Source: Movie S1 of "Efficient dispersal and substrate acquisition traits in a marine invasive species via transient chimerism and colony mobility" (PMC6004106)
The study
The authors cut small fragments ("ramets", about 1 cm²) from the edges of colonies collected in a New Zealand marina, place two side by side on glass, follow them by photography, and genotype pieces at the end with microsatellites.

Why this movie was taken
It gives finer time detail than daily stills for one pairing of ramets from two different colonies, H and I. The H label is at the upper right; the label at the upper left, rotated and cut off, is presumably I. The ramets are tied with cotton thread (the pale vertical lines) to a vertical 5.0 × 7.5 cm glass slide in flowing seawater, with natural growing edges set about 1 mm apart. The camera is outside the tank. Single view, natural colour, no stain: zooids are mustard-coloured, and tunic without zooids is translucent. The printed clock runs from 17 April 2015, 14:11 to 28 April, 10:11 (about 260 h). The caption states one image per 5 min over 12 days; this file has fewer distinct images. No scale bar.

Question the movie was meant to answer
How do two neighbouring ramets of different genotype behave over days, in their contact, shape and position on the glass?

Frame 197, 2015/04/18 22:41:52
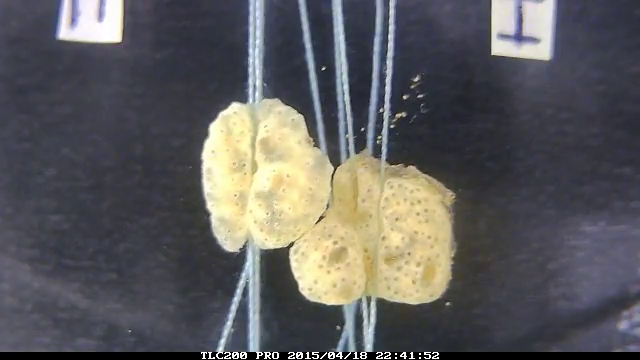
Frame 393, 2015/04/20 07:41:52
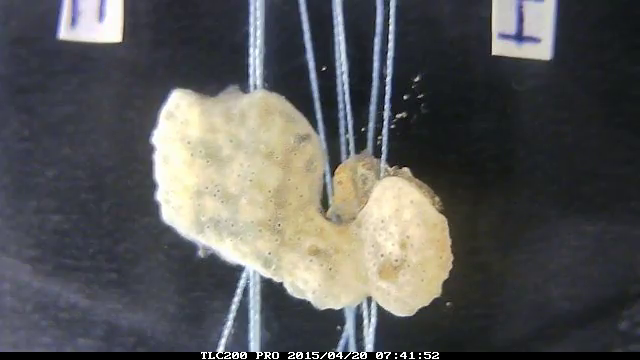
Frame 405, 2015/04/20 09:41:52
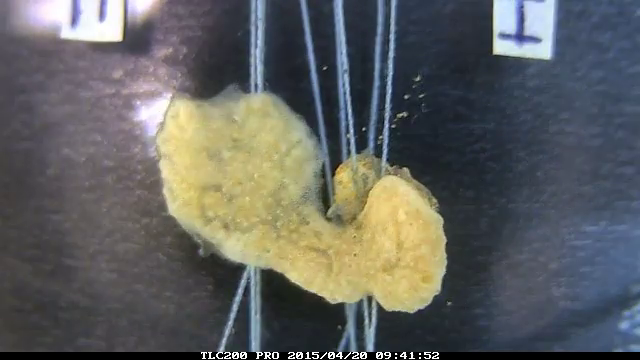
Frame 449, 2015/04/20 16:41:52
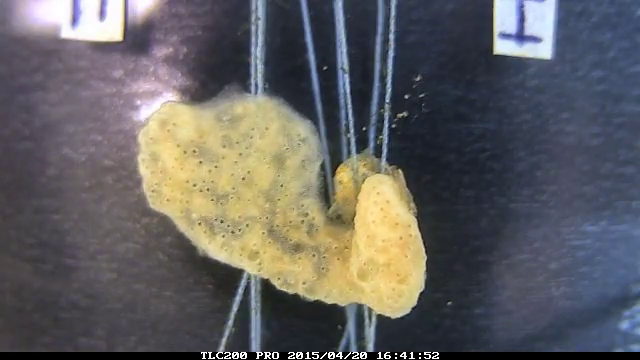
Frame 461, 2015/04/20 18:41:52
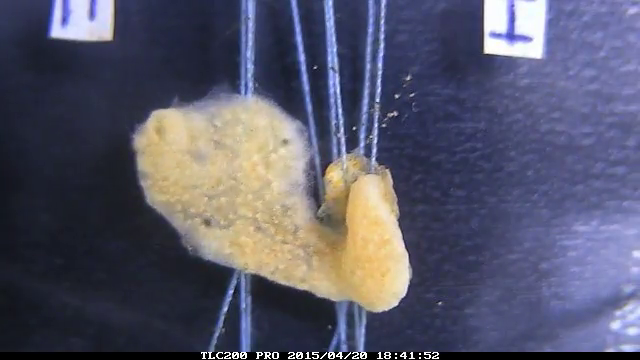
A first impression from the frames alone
The siphon-closure front stopped inside H, not at the genotype boundary. Per the half-hourly notes, at 16:41 on 19 April siphons were closing on I and on H's adjoining lobe while H's own outer lobe stayed open. That lobe closed half an hour later. About a day earlier, before joining, I closed while all of H stayed open. The unit that responded together therefore followed new contact, not genotype. Conduction across a young junction between genotypes, for example by contractile tunic cells, is an inference. One staggered event at half-hour sampling cannot exclude a stimulus that reached I first.

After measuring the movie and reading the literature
Joined sea squirts close together across genetic border
In one event, hours after two genetically different sea-squirt pieces grew together, one piece and the touching lobe of the other began to shut their feeding openings while the rest of that second piece, beyond a tied thread, stayed mostly open until some time in the next half hour.

What could not be tested comes first. There is no seconds-scale film, no controlled touch, no same-genotype control, and the second movie does not resolve siphons. The cause of the closures is therefore unknown, and everything below concerns one pair.

Colonial sea squirts feed through many small siphons that can shut together. The first reader noted that after two genotypes joined, a closure took in one piece and the touching lobe of the other, but not the second piece's outer lobe until half an hour later.

That is in the pixels. At 16:41 on 19 April the near half of the left piece was mostly shut, and its far half and the adjoining lobe partly shut. The outer lobe, past a thread crease, was the least closed at three of three thresholds (0.68-1.04 of its earlier count), though the strictest threshold shows it starting to respond. By 17:11 all were shut or nearly so. The outer lobe is not a frozen video block, and lighting was steady.

The names need swapping: the genotyping figure and the cards show left is H, right is I. The boundary is unchanged, so the logic survives.

Looking for every closure from 25 to 67 h, I found that the adjoining lobe closed with the left piece in none of two closures before joining and in three of three after. At 43 h its own outer lobe closed without it. So the lobe first failed to follow its own genotype, then closed with the other. This supports grouping by contact in this pair.

Several measurements go the other way. The clear lag at the thread is seen in one of three joint closures. At 16:41 closure was deepest at the seam, so a disturbance there spreading both ways fits as well as a front crossing from left to right. Some later joint closures follow lighting changes, and the first left-only closure also came an hour after a brightness jump, so the pieces may simply have differed in sensitivity. The adjoining lobe's count dipped without the left at 66.5 h. Zooid mixing cannot be excluded, since genotypes were taken only at the end.

The paper discusses movement and genotype, not siphon closure, in the parts read. The nearest paper opened describes coordinated contraction through vessels in Botryllus. Contractile tunic cells in a didemnid are recalled but unchecked. Shared closure across a new junction between genotypes was not found in the papers opened. It is a real, modest observation resting on one decisive event, worth filming at seconds resolution.

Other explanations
1. One local external stimulus (debris, animal, flow) at the seam or from the left, reaching the outer lobe later: about 35%. For: closure deepest near the seam; one staggered event; Botryllus siphons close to a tap or jet. Against: no lighting change then; it must cover the whole left piece yet largely spare the outer lobe.
2. Tank-wide stimulus with different latencies: about 10%. For: closures at 76.5, 91.5 and about 101 h follow lighting changes by 1-1.5 h; the left-only closure at 26.5 h also follows a brightness jump at 25.5 h, so unequal sensitivity before joining is possible. Against: none at 50.5 h.
3. Seam tissue contracting as part of fusion: about 10%. For: closure centred on the seam. Against: two later closures involve the whole entity.
4. Chance overlap of independent closures: about 5%. Against: 3 of 3 left closures after joining were shared, from none of 2 before. No formal probability was computed, and five closures in one pair are few.
5. Codec or focus artefact: excluded for the outer lobe.
Separate caveat: the adjoining lobe may already have held some left-genotype zooids. The paper describes apparent intermingling from Day 3; the lobe keeps its outline and cloacal opening through frame 301, but genotypes were sampled only on Day 12.

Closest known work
Nearest opened: PMC9720745 (passages), Botryllus schlosseri: touch-evoked siphon closure, and an excitable colony-wide vascular network (citing Mackie & Singla 1983) with synchronous contraction. Same: coordinated contraction through shared tissue. Differs: vessels, one genotype per colony; didemnid zooids are not joined by vessels (source paper). Left as new: shared closure across a fresh junction between two genotypes in a didemnid, in one pair.
PMC6821838 (passages): D. vexillum intercolony fusion from twice-weekly photos, complete or partial fusion and retreat; no siphon closure in the passages returned.
PMC3269411 (passages): D. vexillum fusion rates; no closure behaviour in those passages.
PMC7344649 (passages): tunicate allorecognition review; no conduction between fused partners in those passages.
Lead from memory, not found by search: Mackie & Singla 1987 on impulse propagation and contraction in the tunic of a compound ascidian. If recalled rightly it explains spreading closure within a didemnid; whether it tested fused or allogeneic colonies is unchecked, so novelty is not established.

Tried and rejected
Stale codec block as cause of the open outer lobe: rejected. Lighting trigger at 50.5 h: rejected, but plausible for later closures and possible for 26.5 h. Pairwise event counts over the whole movie with fixed boxes: unusable after about 100 h. H x L as control: not resolvable. Pure distance from the seam: not favoured, since openness jumps from 0.48 to 1.11 at the crease while left tissue at greater distance is 0.54-0.62, but that is one event. Periodic high counts every 5 h look like coding keyframes and were not treated as biology; frame 301 is one, hence the five-frame baseline. Other measurements against a tidy story: the adjoining lobe's count dips without the left at 66.5 h (0.2-0.4 of its median; not checked by eye); the left near half dips at 41.5 h at one threshold, with low adjoining-lobe counts at 41-41.5 h that look open by eye; at threshold 12 the adjoining lobe at 16:41 (20) is barely below its prior 22-31.

